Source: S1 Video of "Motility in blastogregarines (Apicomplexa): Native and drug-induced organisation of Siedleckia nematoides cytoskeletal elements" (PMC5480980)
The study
The authors examine motility and the cytoskeleton in Siedleckia nematoides, a single-celled apicomplexan parasite living in the intestine of the marine polychaete worm Scoloplos cf. armiger. They combine light, electron and confocal microscopy with drugs that act on actin or microtubules.

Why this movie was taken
It shows the untreated condition, for comparison with drug-treated parasites. A small piece of dissected host intestine with parasites still attached was placed in seawater on a cavity slide, without drug. The parasites attach to the intestinal epithelium by their apical (front) end; the other end is free. The movie is a single panel of transmitted light microscopy in greyscale, with no fluorescent marker or stain. The large dark mass is host tissue; the slender pale bodies at its edge are parasites. The red clock, partly cut off at the top right, appears to read hours, minutes and seconds, from about 15 s to 1 min 12 s. No scale bar is visible and no scale is given.

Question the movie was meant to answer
How, if at all, do attached, untreated parasites move or change shape, and in which parts of the body?

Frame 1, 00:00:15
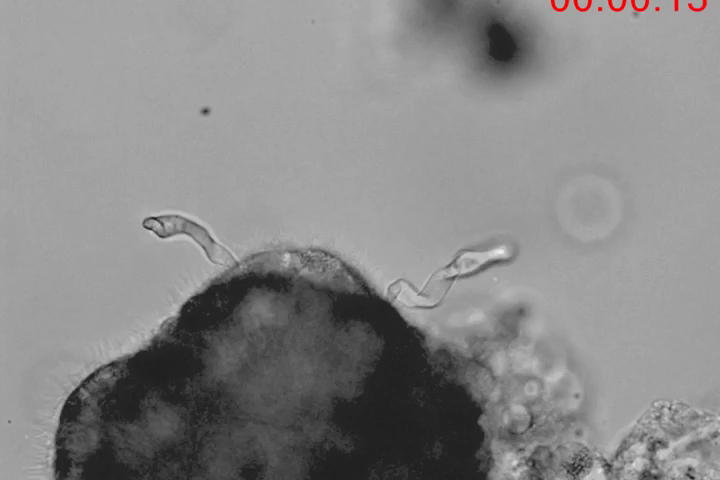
Two *Siedleckia* parasites are anchored in the host's gut lining by their apical ends, leaving the rest of each long cell free to move in the seawater. The epithelium carries a fringe of fine hair-like projections, most likely cilia, so its surface still appears intact around the attachment sites.

Each parasite is one cell enclosed by a pellicle, a plasma membrane backed by flattened inner membranes. From other work, microtubules run beneath the blastogregarine pellicle, and the cell also contains actin. Many apicomplexan zoites glide using actin and myosin, whereas attached blastogregarines are known for bending and twisting in place. The drug treatments ask which filaments support this movement; this untreated preparation supplies the baseline.

Both cells are already away from a straight shape. One arches gently and is hooked at its free tip. The other bends sharply near its attachment and again further out, with overlapping edges that suggest a flattened body turning about its long axis. Its bright, blurred free end probably rises out of the focal plane, so the bending seems three-dimensional. Several bends in one cell suggest that curvature is set locally along the body, but a single frame cannot distinguish active bending from a held posture or from pushing by cilia or water flow.

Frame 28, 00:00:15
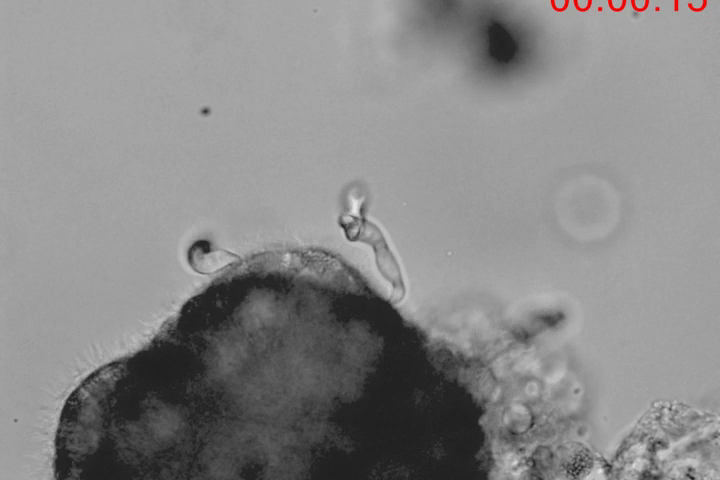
Both anchored parasites are actively bending: within a second or two by the partly cut-off clock, their free bodies swing widely while their apical attachments stay put. The cell beside the lumpy tissue rises and sweeps toward the crest of the gut lining. Its bend near the attachment opens out, leaving a nearly straight front half and a sharp, overlapping fold near the free end, so curvature is being redistributed along the cell.

The other parasite first straightens upward, then curls its free end into a hook and folds down toward the epithelium. Its apparent shortening is probably tilt out of the focal plane, not contraction.

Suspended particles barely drift and the two cells move differently, which weakens the earlier alternative of water flow. Local forces in the cortex, perhaps involving microtubules beneath the pellicle, probably drive the bends, though this movie cannot identify the motor. A blurred, elongated body shifting over the lumpy tissue may be a third parasite.

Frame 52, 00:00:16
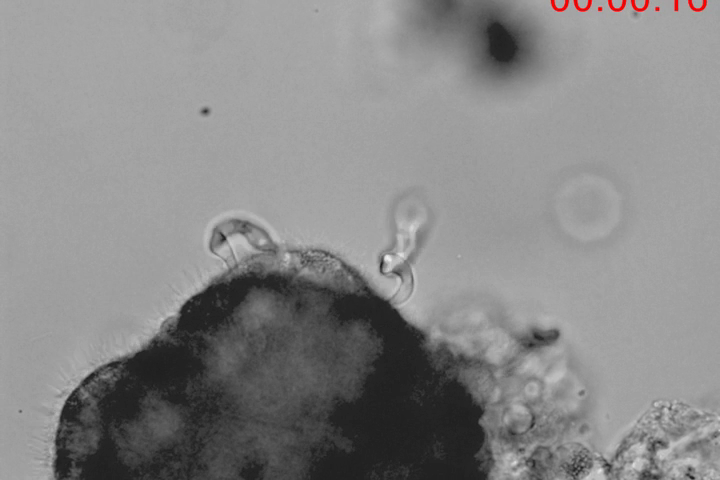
Both parasites continue to bend actively, and within about a second the sharpest curvature in the cell beside the lumpy tissue shifts from near its free end to just above its attachment. On the way, the body briefly straightens upward with its edges crossing like a twisted ribbon. The front part then tightens into a hook, while the free part stays upright and blurred, out of the focal plane. This suggests that a bend and twist pass toward the anchored end, although rotation in depth could exaggerate that travel.

The other parasite uncurls from the epithelium and arches its free end back over its own attachment toward the crest. Its narrow anchored end stays nearly fixed, so the apical hold resists the swing.

Such rapid, reversible changes probably come from force applied unevenly around the cortex, with stiff subpellicular microtubules shaping or storing the bends. The dark elongated body over the lumpy tissue also changes outline, which modestly supports a third parasite.

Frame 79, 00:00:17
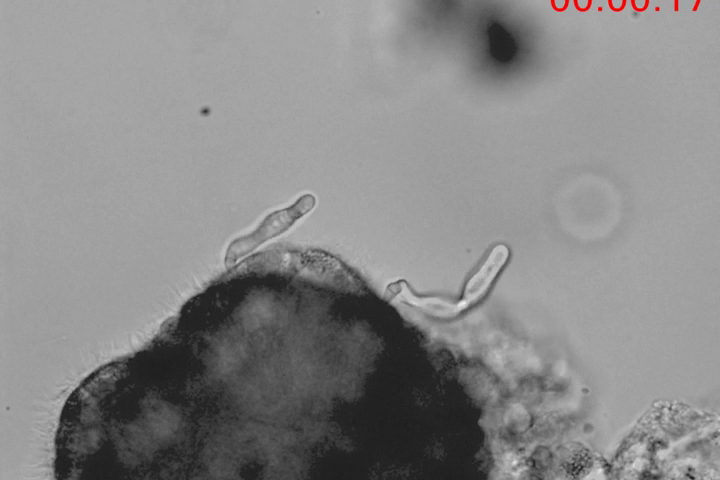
Both parasites straighten from tightly curved postures in a fast swing that takes about half a second. The cell beside the lumpy tissue first closes its hook into a ring just above the attachment, which slows it briefly, then rapidly unrolls and sweeps down toward that tissue. Its free body returns to focus at full length, supporting tilt rather than contraction as the cause of earlier blur and apparent shortening. A small kink remains at the base, consistent with the bend having moved there, and a new mid-body bend with crossing edges suggests renewed twisting.

The other parasite keeps lifting its arch slowly, then raises its free end off the crest and becomes nearly straight. The only complete stop shared by the two cells is a repeated video frame, so the movie shows no true hold in both. The fast straightening could be elastic recoil of a microtubule-stiffened pellicle as local force relaxes, or active bending on the opposite side.

The dark body over the lumpy tissue sinks and fades from its place, consistent with a third parasite moving out of focus.

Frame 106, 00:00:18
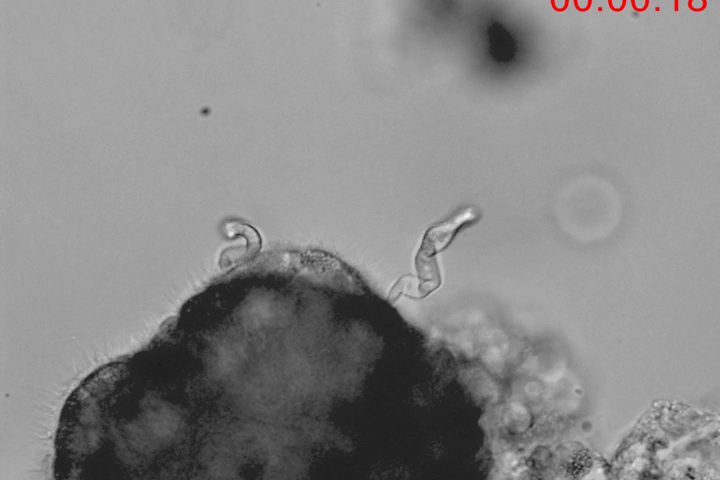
Both parasites generate new bends, and in at least one of them the bending starts at the free end. The parasite near the crest was almost straight, but its free tip kinks first. The outer half then folds partly out of focus, slows there, and finally curls back over its own attachment until most of the body is hooked. Recoil of a stiff pellicle would restore a resting shape rather than start a fresh bend, so this curl is probably actively driven, although recoil could still assist straightening.

In the cell beside the lumpy tissue, the mid-body bend rounds out and sharpens again closer to the attachment. In the last third of a second, however, the basal kink opens, the body swings upward, and that sharp bend slides slightly outward again. Bends in this cell therefore do not travel only toward the anchored end, as I suggested earlier; the direction seems to reverse as the swing begins. Its edges still cross further out, so the cell ends as a zigzag that is probably a flattened helix, with the apical hold still fixed. Bending coupled to twist would fit force acting along obliquely running cortical filaments, but that is a guess.

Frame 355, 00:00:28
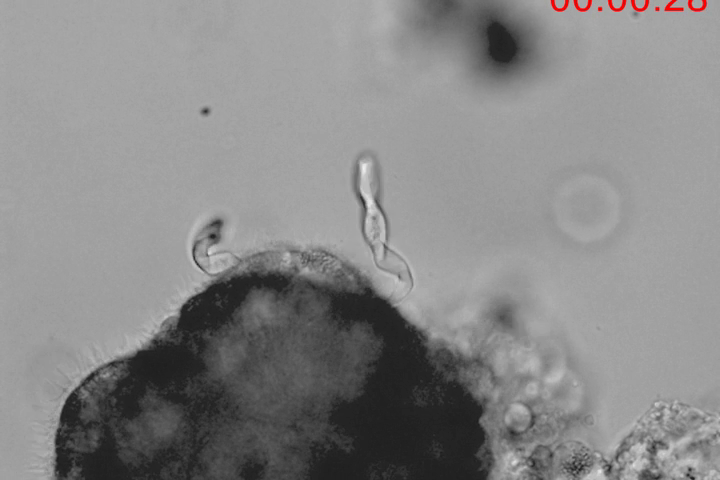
By about ten seconds later, both parasites are still bending from fixed apical attachments, and the motion now looks like a repeated stroke. Over about four seconds, the cell beside the lumpy tissue goes from an upright, twisted ribbon to a tight ring above its attachment. It unrolls toward that tissue, rises as a zigzag, sweeps toward the crest and returns almost exactly to its starting shape. It passed through much the same sequence earlier, so the stroke is probably built into its cortex: local force in a fixed order, shaped by the subpellicular microtubules. This argues against random flexing or passive recoil alone.

The parasite near the crest again hooks its tip first, then rolls the bend over and straightens pointing away from the crest. It ends curved rather than in its starting posture, so the two cells are not locked in step.

A hooked body over the lumpy tissue reappears, changes shape, fades and returns, which makes a third parasite likely.

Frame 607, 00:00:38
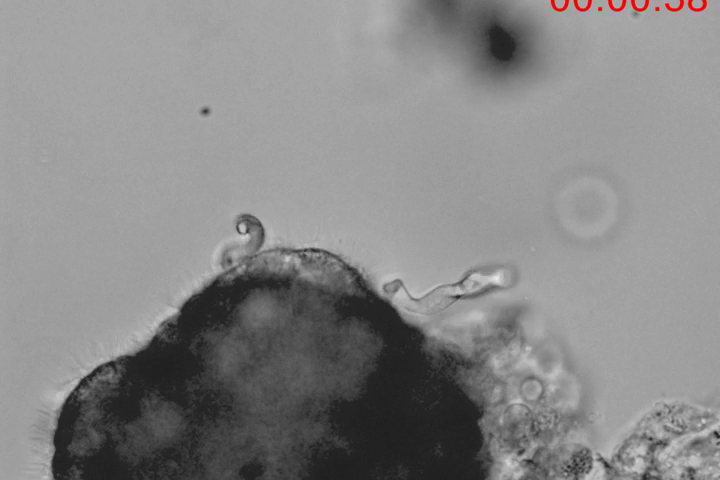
Both parasites keep bending from fixed apical attachments, with no sign of tiring, so their cortical machinery is probably powered continuously and reset after each stroke. The cell beside the lumpy tissue repeats its known sequence: from a zigzag it swings toward the crest, stands as a twisted ribbon, hooks, closes into a ring above its attachment, then unrolls rapidly and returns to nearly its starting posture. One round again takes about 4.2 seconds, so its rhythm is unchanged. Its bends run both ways: during the swing toward the crest the base straightens and the sharp bend lies further out, whereas from the ribbon onward the coil tightens down to a small basal kink. Rotation of a helical body could produce both.

The parasite near the crest hooks its tip, folds onto the epithelium, straightens toward the crest, then hooks its tip again. Bending thus starts at the tip from both upright postures, suggesting active force can be applied to different faces of the cortex. It ends curled, not as it began, so each cell probably sets its own rhythm.

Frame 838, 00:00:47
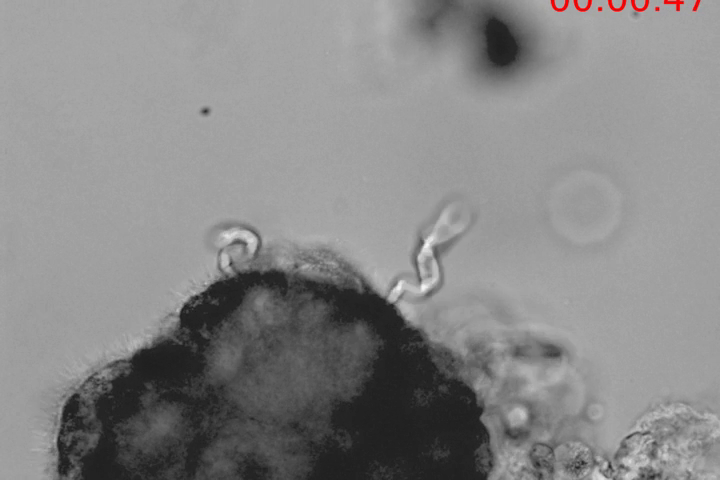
Both parasites keep their full range of bending half a minute in, with apical attachments holding, so untreated cells sustain this motion without visible loss of reach. The cell beside the lumpy tissue leans toward the crest, stands as a twisted ribbon, closes into a ring above its attachment, then rapidly sweeps outward and rises as a zigzag, again in about four seconds. The other cell folds onto the epithelium, straightens, kinks at its free tip and curls progressively until most of its body is hooked, supporting bending that begins at the tip.

As at 17 seconds, the second cell straightens close to the time its neighbour unrolls, but this pairing is not kept from stroke to stroke. The crest cell has now leaned toward the crest at about 17, 24, 30, 37 and 46 seconds, so its full cycle takes roughly 6.5 to 9 seconds against about four for its neighbour. At 24 seconds the neighbour was an upright ribbon instead. The two cells probably time their bending separately, and the crest cell's rhythm is the less regular.

A change of focus reveals a tapered body over the lumpy tissue whose outline shifts, further supporting a third parasite.

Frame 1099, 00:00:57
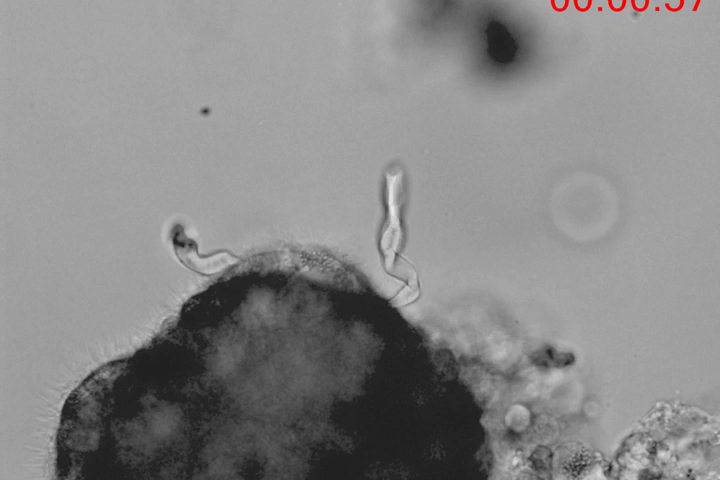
Both parasites are still bending from firmly held apical ends about 44 seconds into the recording, with no visible loss of range or speed, so untreated cells maintain this motion steadily. The cell beside the lumpy tissue again goes from twisted ribbon to basal ring, fast unrolling, zigzag, and back to almost the same ribbon in about four seconds.

The parasite near the crest does not finish a cycle in that time. It starts leaning toward the crest, hooks its tip, folds over its attachment and after about 3.5 seconds straightens pointing away, where the tip kinks again. As the fold opens, the base straightens first and the bend moves out to the tip, so a bend that began at the tip also leaves there. Together with the opposite half-stroke seen by 38 seconds, this suggests that it bends toward alternate sides, so its full cycle of about seven seconds holds two half-strokes. Its cortex probably activates opposite faces in turn. Its hook begins while its neighbour is still closing its ring, a different pairing from 46 seconds, which gives no support for coupling.

The dark body over the lumpy tissue sharpens and hooks, again fitting a third parasite.

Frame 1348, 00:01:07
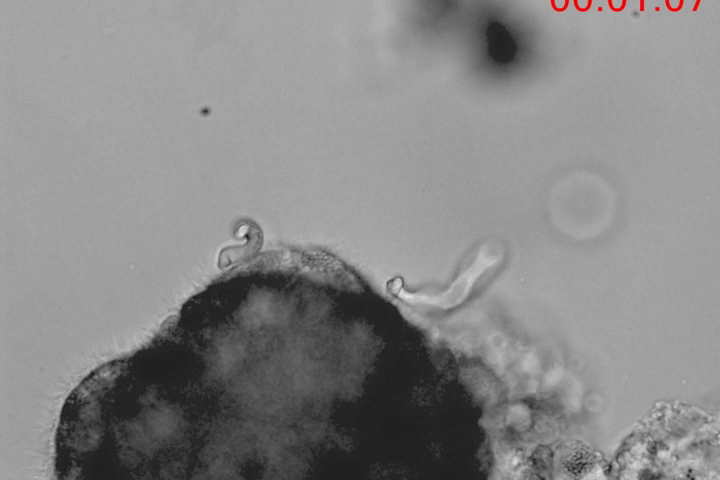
Both parasites are still bending at full range after about 54 seconds, with their apical holds fixed, so untreated cells keep this motility going without visible fatigue. The cell beside the lumpy tissue goes through its familiar stroke and again returns to nearly the same posture in about four seconds. As it swings up, its base straightens and the sharp bend shifts outward; then the twist winds down into a basal ring and persists as a small kink during unrolling.

In about three seconds, the parasite near the crest completes one half-stroke. It starts straight and pointing away, curls from the tip, arches over its attachment and straightens toward the crest, then hooks its tip again. This supports alternate activation of opposite cortical faces. It is already in its next hook when its neighbour's posture repeats, and their pairing differs from that at 57 seconds. That drift argues against tight coupling, so each cell probably times its own bending.

The hooked body over the lumpy tissue, now with a faint stalk-like extension, again changes shape and fades, as a third anchored parasite would.

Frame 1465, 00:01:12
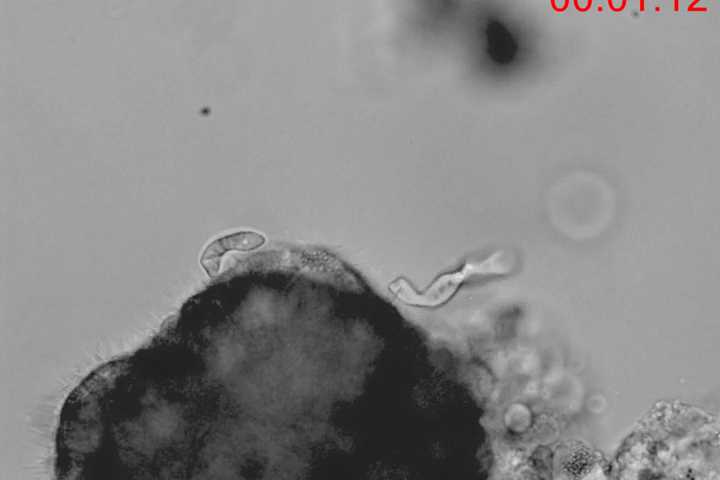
Both parasites are still bending at full reach almost a minute in, so the untreated pattern is sustained bending and twisting along the free body, with only the apical hold fixed. The cell beside the lumpy tissue rises as a zigzag, swings to the crest and stands as a ribbon with edges crossing at several points, probably a flattened helix. Its coil then tightens just above the attachment while the outer body sweeps outward, and it returns to a zigzag.

The parasite near the crest curls tightly, then straightens from the base while its outer half stays hooked. It then leans away and arches over its attachment toward the crest, fitting alternate activation of opposite cortical faces. Fine lines across this bent cell may be pellicle folds.

A dark body over the lumpy tissue again changes shape, as a third parasite would. Uneven force in a microtubule-stiffened cortex remains the likeliest explanation, but only the drug treatments can test the filaments' roles.

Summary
Two *Siedleckia* cells stayed anchored in the host gut epithelium by their apical ends while their free bodies bent and twisted throughout, from 13 s to 1 min 12 s. The cell beside the lumpy tissue repeated a fixed stroke every 4.2 seconds on average: twisted ribbon, ring above its attachment, fast unrolling, then zigzag. Its postures at 13 s and 1 min 12 s nearly match. The cell near the crest curled tip-first, arched over its attachment and straightened toward alternate sides, taking 6.5 to 9 seconds (mean 7.1) for a full cycle. A third body over the lumpy tissue also moved repeatedly. Range and speed did not visibly decline.

Known structure suggests how this could work: microtubules beneath the pellicle would give stiffness and shape, while force applied unevenly around the cortex would bend it. Orderly, repeated strokes among barely drifting particles argue against water flow or passive recoil alone. In the study's companion movie, attached cells in colchicine stay nearly straight, which fits a need for microtubules. The motor remains unidentified here.

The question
The movie clearly shows that attached, untreated parasites move continuously by bending and twisting. Only the narrow apical attachment stays in place; curvature appears from just above it to the free tip. Frames at 13 and 17 s show opposite postures of the crest cell and a zigzag changing to a broad bend with a basal kink in its neighbour. The 28 and 57 s frames show the twisted ribbon, and 1 min 12 s shows activity persisting. Apparent shortening is best explained by tilt, because full length returns. The answer is partial for three-dimensional shape, small length changes and how typical two cells are, and this movie alone says nothing about filament roles.

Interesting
1. Bends run both ways within one stroke. The crest cell's hook starts at the tip and spreads toward the base, then the base straightens first and the bend leaves at the tip. In its neighbour a sharp bend slides outward from about a quarter to about half of the body length in under a second, and the later twist winds down into a ring at the attachment. Free *Selenidium* cells also coil around their front end (PMC5669490). I am fairly sure of the outward phase, less of the inward one, since rotation of a helix can mimic travel. High-speed three-dimensional curvature tracking would test it.

2. Two neighbours keep different rhythms: one returns in 4.2 seconds, the other alternates sides over about seven, with no fixed phase between them. Each of the crest cell's half-strokes takes about three to four and a half seconds. They may be at different developmental stages or viewed from different angles. I am sure of the timing but not the cause. Tracking many cells and perturbing calcium would help.

3. The third body descends seven times, about 8.3 seconds apart, close to two strokes of the cell beside the lumpy tissue and within roughly a second of every second outward sweep. It is probably a third attached parasite that alternates sides, and the two might be coupled through water or tissue. Seven cycles cannot exclude coincidence, the neighbour's free end may add signal, and the attachment is hidden. Refocusing and tracking both phases for longer would test its identity and any coupling.

